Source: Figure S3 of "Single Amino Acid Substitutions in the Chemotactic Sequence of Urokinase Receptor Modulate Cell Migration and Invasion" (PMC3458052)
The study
The authors put human uPAR, either wild type or with serine 90 changed to glutamate (S90E) or proline (S90P), into human embryonic kidney (HEK) 293 cells, which have no uPAR of their own, and test adhesion, signalling, shape and migration.

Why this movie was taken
It is one of three movies of unstimulated single-cell movement, one per receptor form. This one shows the stable clone 293/uPAR-S90E-3. Cells were plated sparsely in growth medium and filmed 24 h later at 37°C, 5% CO2, with no chemoattractant gradient. Single panel, described as phase contrast, no fluorescent marker. The coloured, numbered lines are software tracks of 12 randomly chosen cells; colours only tell cells apart, and whole tracks are already drawn in the first frame. Stated timing: one frame every 15 s for 70 min; the file has 350 frames, which does not match this exactly. No clock or scale bar is visible.

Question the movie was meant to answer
How do single cells carrying uPAR-S90E move without a chemoattractant, in distance covered and straightness of path?

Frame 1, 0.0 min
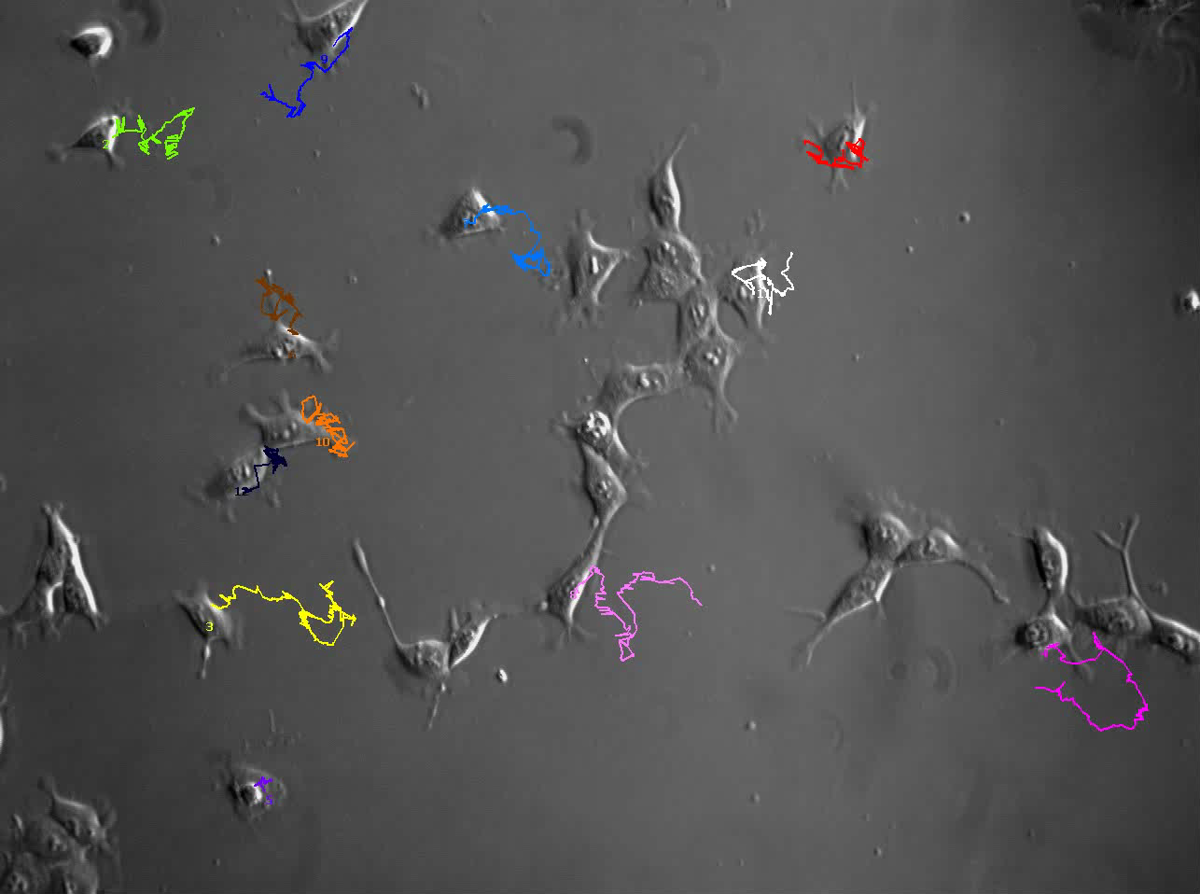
These are HEK 293 cells carrying human uPAR-S90E, crawling with no imposed gradient. uPAR is a GPI-anchored surface receptor with no cytoplasmic tail. In other work it binds urokinase and matrix vitronectin, and signals through partners such as integrins and formyl peptide receptors to the Rho-family GTPases that drive actin protrusion. Serine 90 lies in the SRSRY stretch linking the first two domains, which engages formyl peptide receptors; glutamate adds a negative charge there, as a phosphate would. The movie asks how that change affects basal motility: how far cells crawl, and how long they hold a direction.

A day after plating, most cells are attached and spread. Many are polarized, with the nucleus and its nucleoli in a thick body, thin ragged margins that are probably lamellipodia, and tapered processes that are probably adherent tails. A bright, compact cell near one corner is poorly spread. Some cells are isolated, but others form a branching chain, and several tracked cells touch neighbours, so contact may also steer them.

The pre-drawn tracks preview the outcome: several cells will wander and double back, and one will barely leave its spot. This still frame cannot show speed, nor attribute any behaviour to S90E without the other clones.

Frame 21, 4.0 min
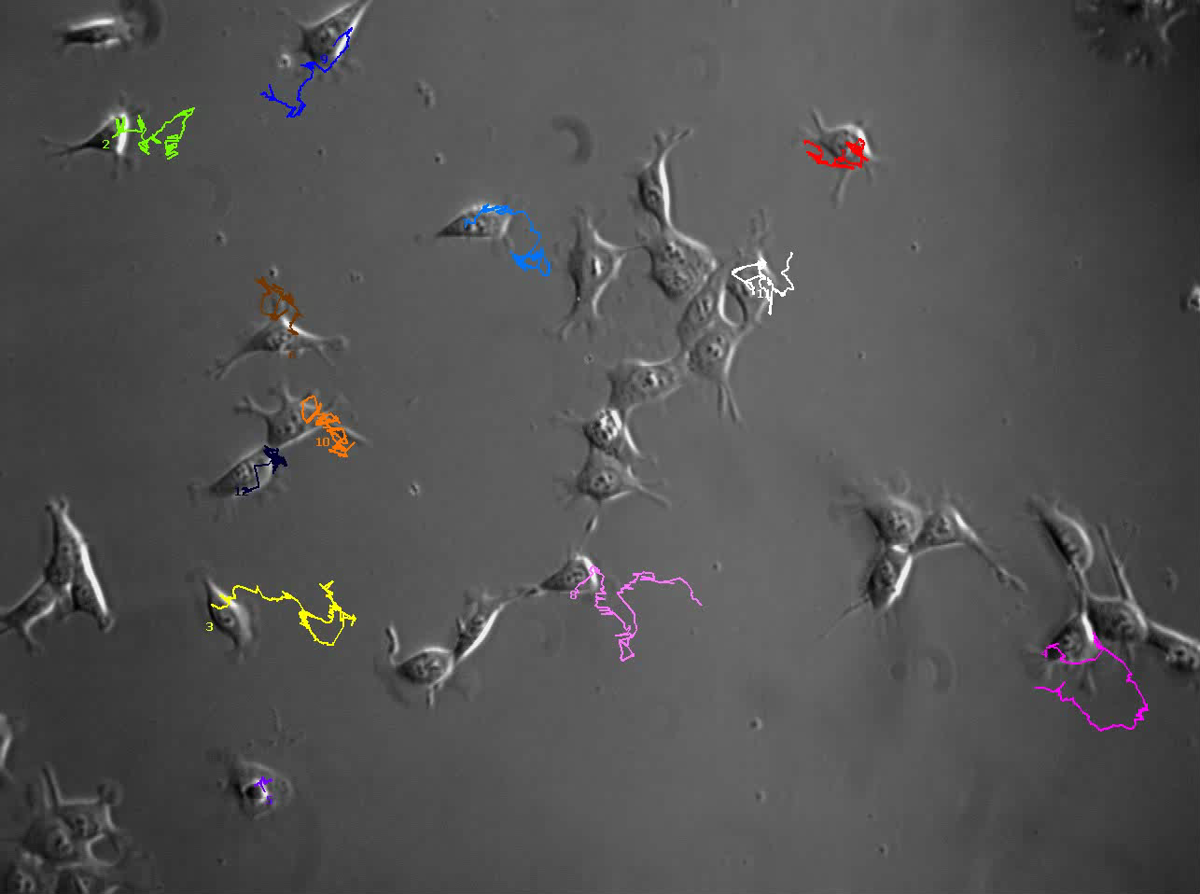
The cells are mainly changing shape, pulling in old processes and exchanging contacts, while most nuclei shift only slightly. In the three-cell group, the lowest cell shortens its long tail and rounds up its body by about 2 min. The forked process of a nearby cell collapses toward a single stalk, and the pair below the central chain draws in its long arm to a short hook. Retraction within minutes suggests adhesions releasing under actomyosin tension, probably driven by RhoA and ROCK.

The central chain also rewires: its lowest cell first meets a process from the neighbouring pair, then its link to the cell above thins to a beaded thread. The tracked cell in the right-hand cluster likewise stretches its bridge to the cell above while extending spiky protrusions on its free side. Pulling by neighbours therefore probably contributes to some tracks, alongside autonomous crawling.

The compact corner cell has flattened and elongated, so its poor spreading was transient.

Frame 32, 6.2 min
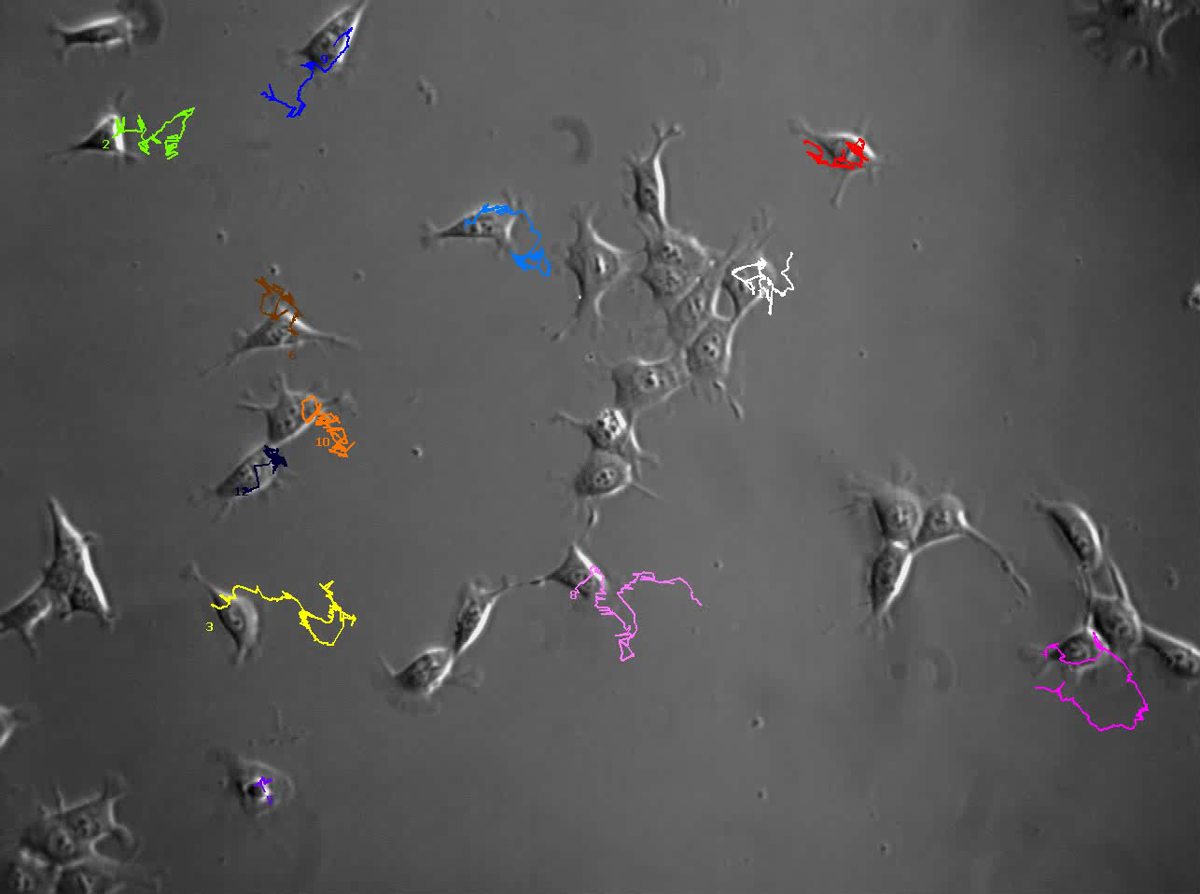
The cells keep remodelling their edges faster than they travel: most nuclei move by only a fraction of a cell length while processes come and go. In the three-cell group, the lowest cell loses its thin trailing fibre by about 5.4 min and then puts out short spikes at the same end, whereas its upper-left neighbour keeps a ragged fan of protrusions throughout. Rac- and Cdc42-driven actin assembly probably builds these protrusions, but few seem to mature into adhesions strong enough to pull the body along.

A few cells do couple shape to movement. Cell 3 shifts its nucleus away from a lengthening tail, and cell 6 moves its body upward as its side processes thin to points.

Contacts thin without failing. The beaded thread above cell 8 narrows to one or two very fine strands, but these still run from the bead to a pointed corner of the cell, so the chain may still be pulling on it. In the right-hand cluster, the tracked cell stays tethered and its underside spikes shorten, consistent with neighbours restraining it.

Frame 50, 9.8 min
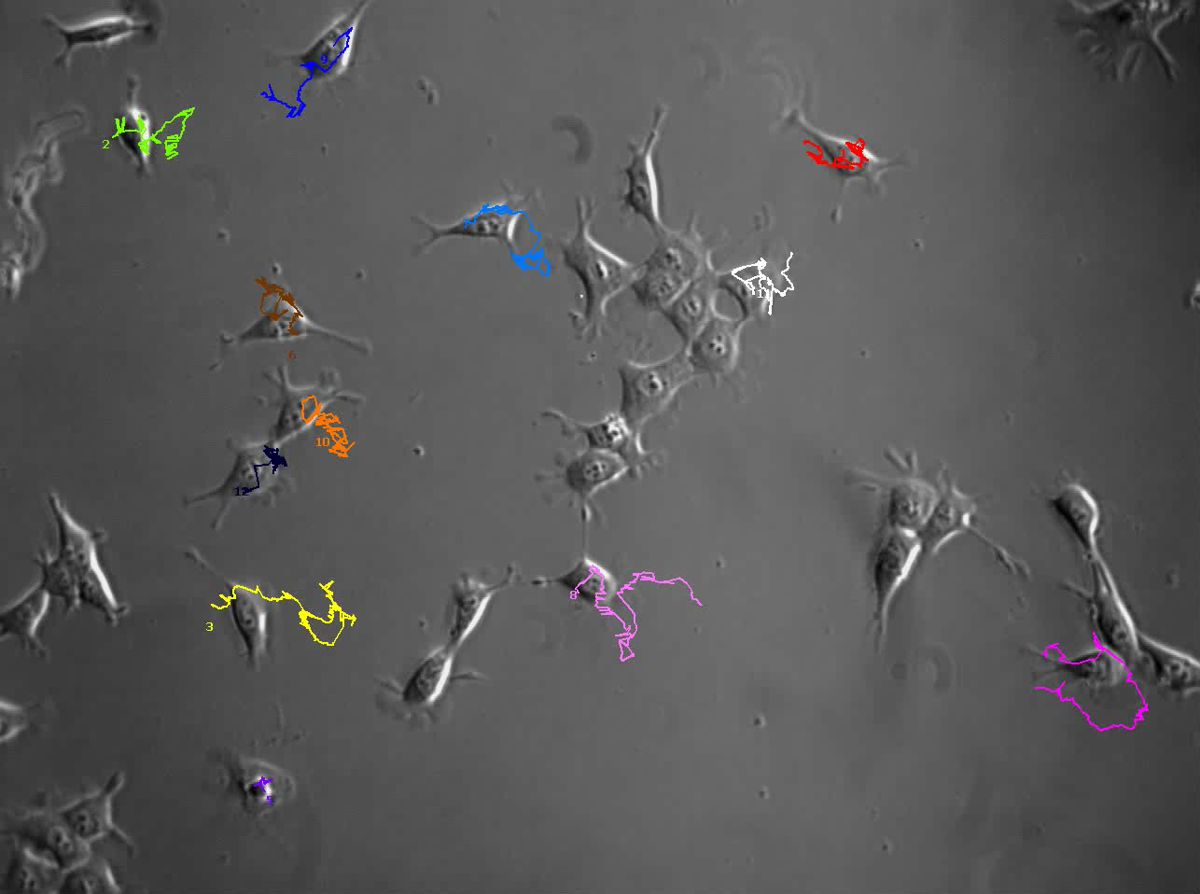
Cell 2 gives the clearest case so far of retraction coupled to forward movement. It pulls in its long tail over about 2 min, and its body shifts about half a cell length toward the opposite side, then lies across its former axis. Release of rear adhesions under myosin tension probably freed the body to advance. Because the axis turned too, one step need not fix the next direction, which fits its zigzag track.

Other cells rebuild shape with little travel. Cell 12 grows two branching processes away from cell 10, and their contact narrows, perhaps through pulling on both sides. The isolated cell at upper right draws out a long process while its body stays near its spot.

In the right-hand cluster, partners change: the tracked cell flattens below its middle neighbour and its tether to the upper cell is no longer evident, while the middle cell stretches and is now the one joined to the upper cell. Cell 8 stays strung between the chain and the neighbouring pair by its two fine strands.

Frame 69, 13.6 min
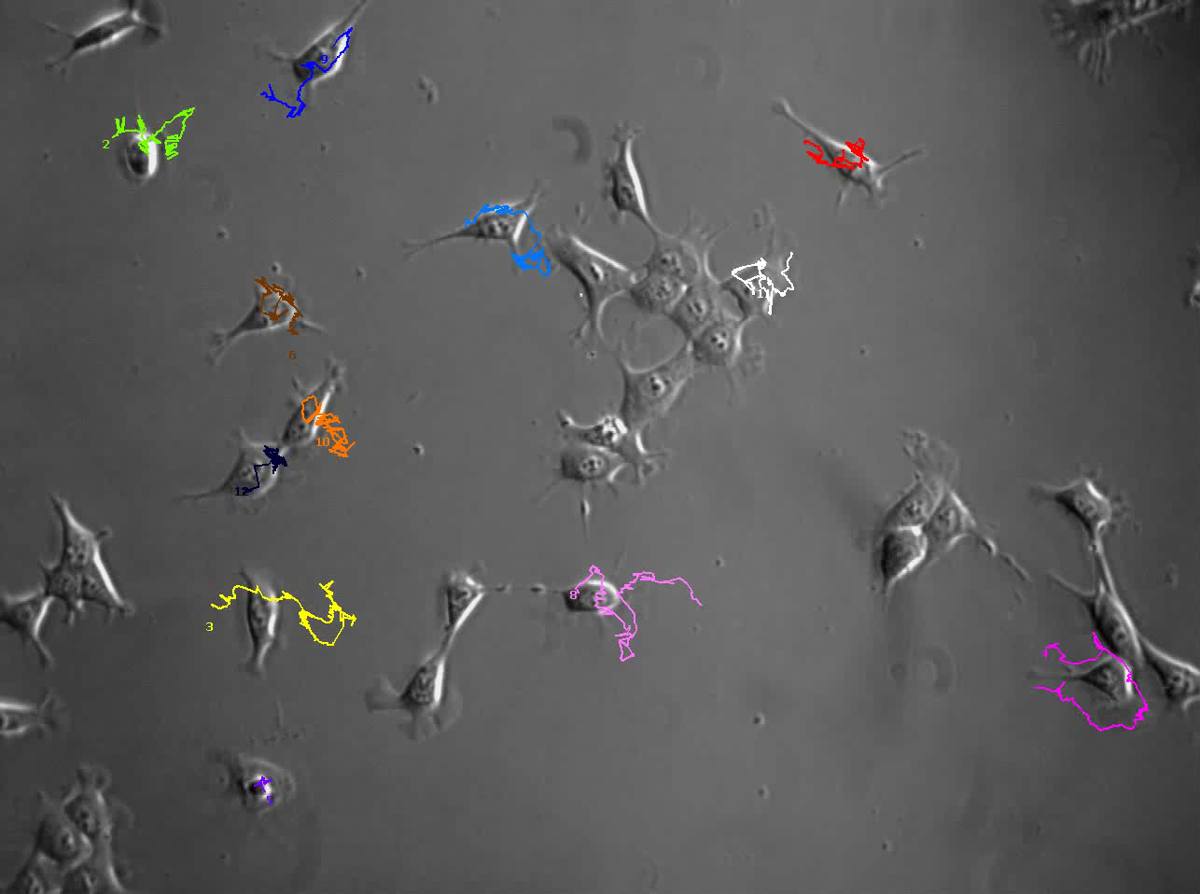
Several cells release long-held processes quickly, so tension appears to build until an attachment fails. Cell 8's thread to the chain thins and is gone by 13.6 min; the chain cell above keeps only a short beaded stub, while cell 8 contracts into a compact body, shifted slightly away from it. This recoil supports the idea that contacts were pulling on it, and its beaded strand to the neighbouring pair may still do so.

Cell 6 holds its long side process until about 12.8 min, then draws in most of it within the next minute with little travel. Cell 2 instead loses its upper tail near the end, rounds up and shifts the opposite way, again coupling retraction to displacement. Cell 10 gathers its side branches around 11.6 min and elongates in line with cell 12. Myosin contraction and adhesion release probably drive all of these.

Protrusion continues elsewhere: the lower cell of the pair spreads broad lamellae on two sides, without yet choosing a front. In the three-cell group, the earlier fan narrows and the lowest cell rounds.

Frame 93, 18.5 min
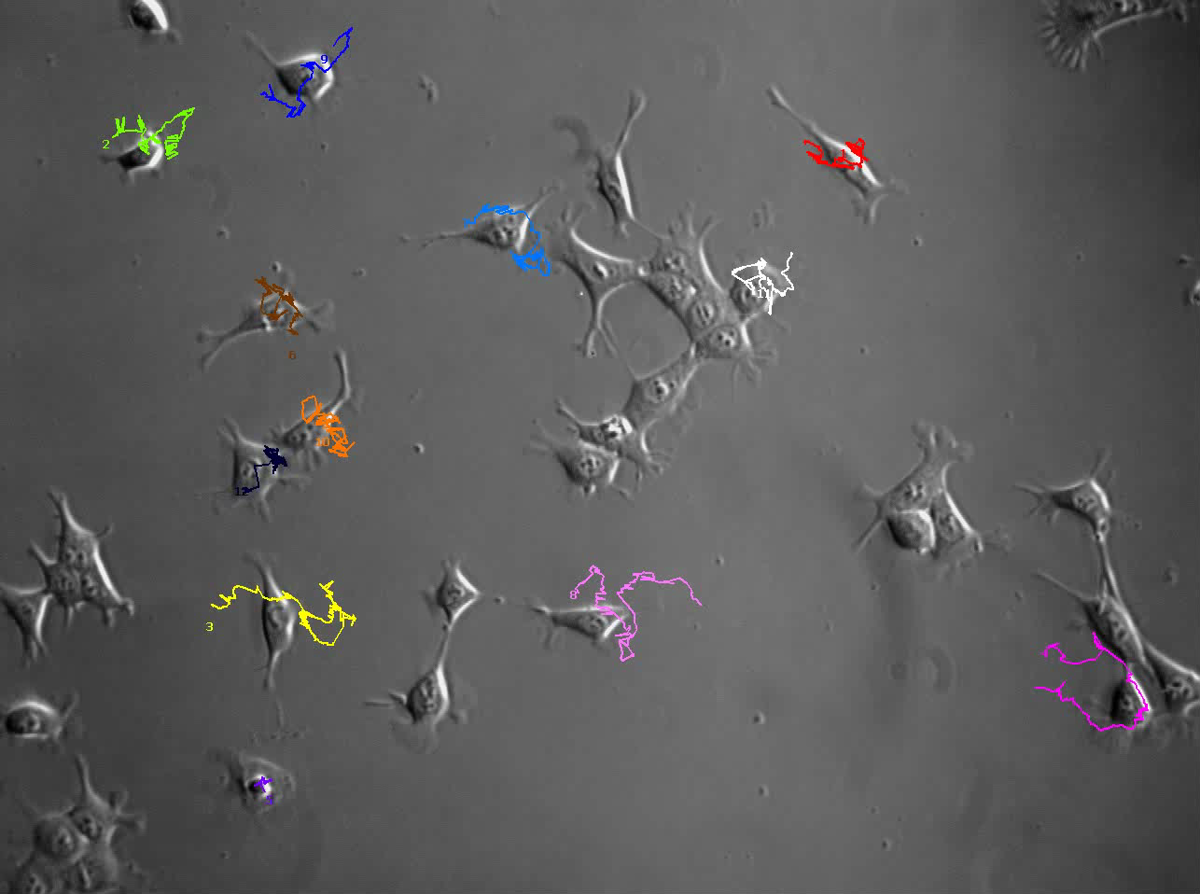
Contraction followed by fresh spreading dominates this interval, and freed cells move a short step. Cell 8, compact after losing its thread to the chain, re-spreads by about 16 min, shifting further from the chain and drawing out a tapered process toward the pair. Its strand to the pair thins almost beyond visibility, but a bead stays in line between the two cells with a faint thread beside it, so the pair may still exert a weak pull.

In the right-hand cluster, the tracked cell withdraws its free-side process, rounds by 16 min and slides along its middle neighbour. This contact seems to guide it rather than simply restrain it.

Cells 9 and 12 also lose tails: cell 9's body advances away from its old one, whereas cell 12 mostly reshapes beside cell 10. The three-cell group's lowest cell rounds and tucks between its neighbours. The central chain's link narrows to a neck, probably under actomyosin tension. Cell 5 stays put.

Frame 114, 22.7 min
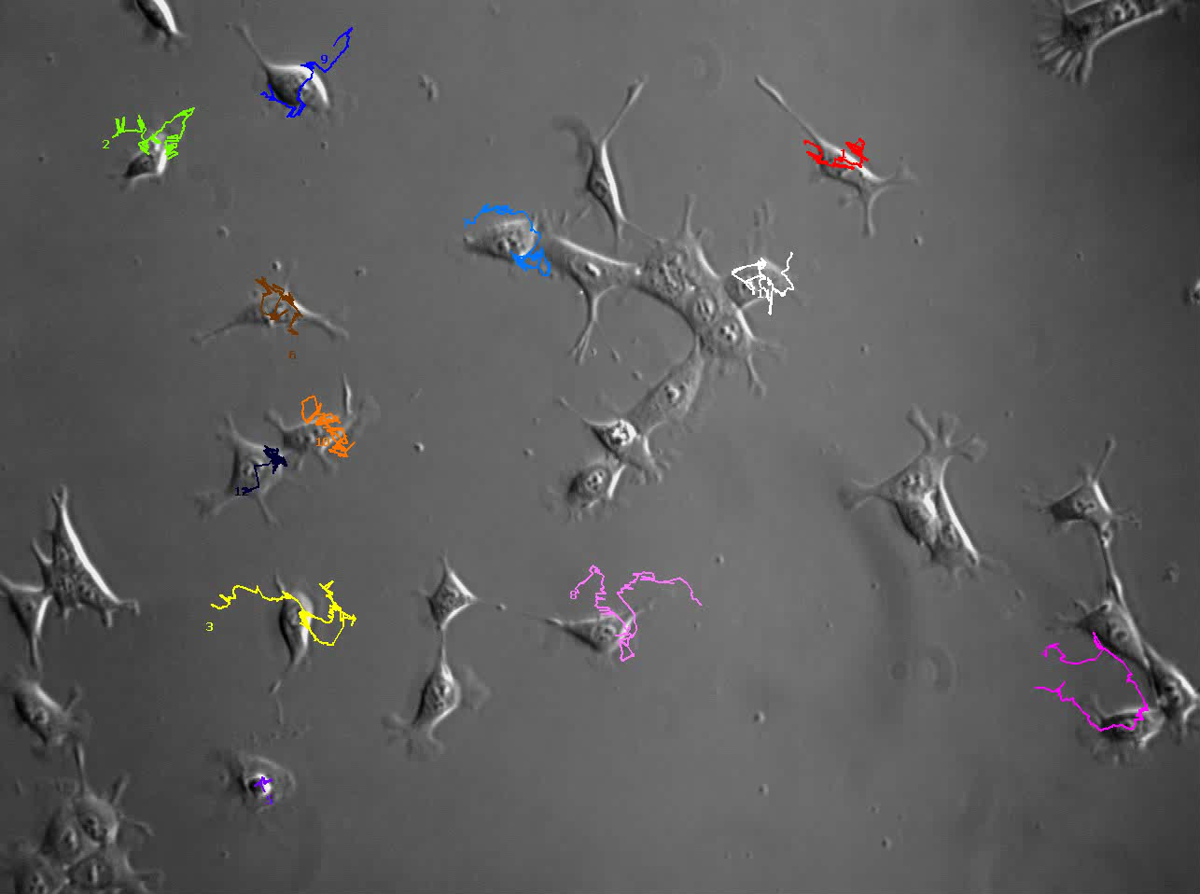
Cell 3 keeps moving sideways, across its own long axis, and now builds a clear front on that flank. It has been drifting this way since early in the movie; from about 21.3 min its right flank bulges into a broad margin, its upper process shortens and its body keeps shifting at much the same pace while the lower tail stays anchored. Rac-driven actin assembly probably builds this edge, showing that a spindle's long axis need not set its direction of travel.

Elsewhere, retraction and re-spreading alternate. The tracked cell beside the central chain loses its long tail by about 20.5 min, flattens and joins the chain's nearest arm. Cell 10's upper process thins at its base and looks nearly severed by 22.7 min, while spikes appear beside it, with little travel. The tracked cell in the right-hand cluster flattens away from its rounded state, as does the rounded cell in the three-cell group.

In the far-left group, one cell pulls its flank into a straight, smooth edge by 19.9 min, probably a contractile actin bundle strung between adhesions. Cell 5 remains in place.

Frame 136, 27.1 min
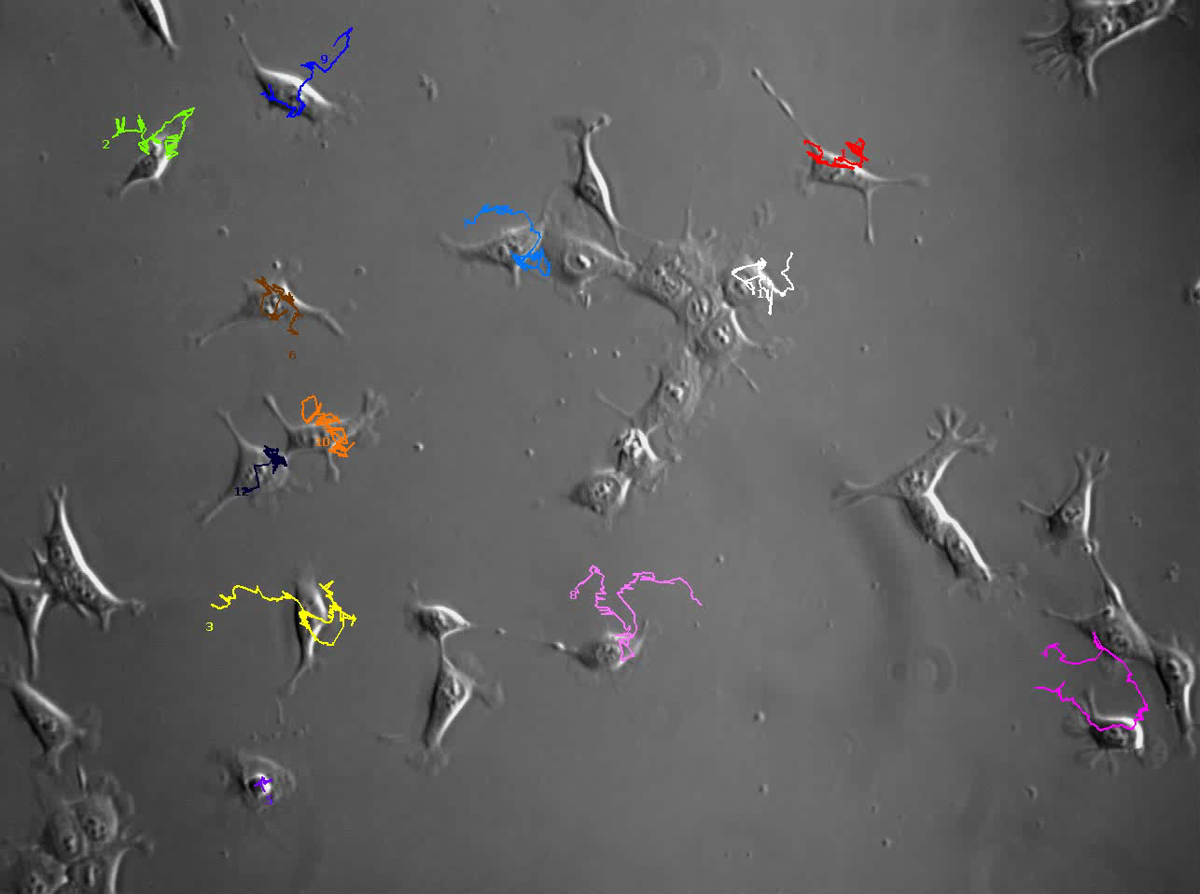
Retraction on one side continues to be matched by new protrusion elsewhere. The chain cell nearest its tracked neighbour keeps its long downward arm until about 24 min, then withdraws it to a stub within 3 min and spreads broadly against that neighbour. Adhesion release under myosin tension probably frees membrane and actin for reuse. Cell 10 loses its nearly severed process by 24.1 min and extends a flat process beside the old site and another underneath, with little net travel.

Cell 8 still shares a fine beaded strand with the pair. Its taper thins to a thread while its far side spreads, and the pair's upper cell loses its apical spike and draws out toward it, consistent with tension along the strand.

Cell 3 continues sideways. In the right-hand cluster, the tracked cell opens a gap from its middle neighbour, with spikes on its free side, so contact guidance was temporary. The isolated cell at upper right thins its tail to beads while extending opposite processes.

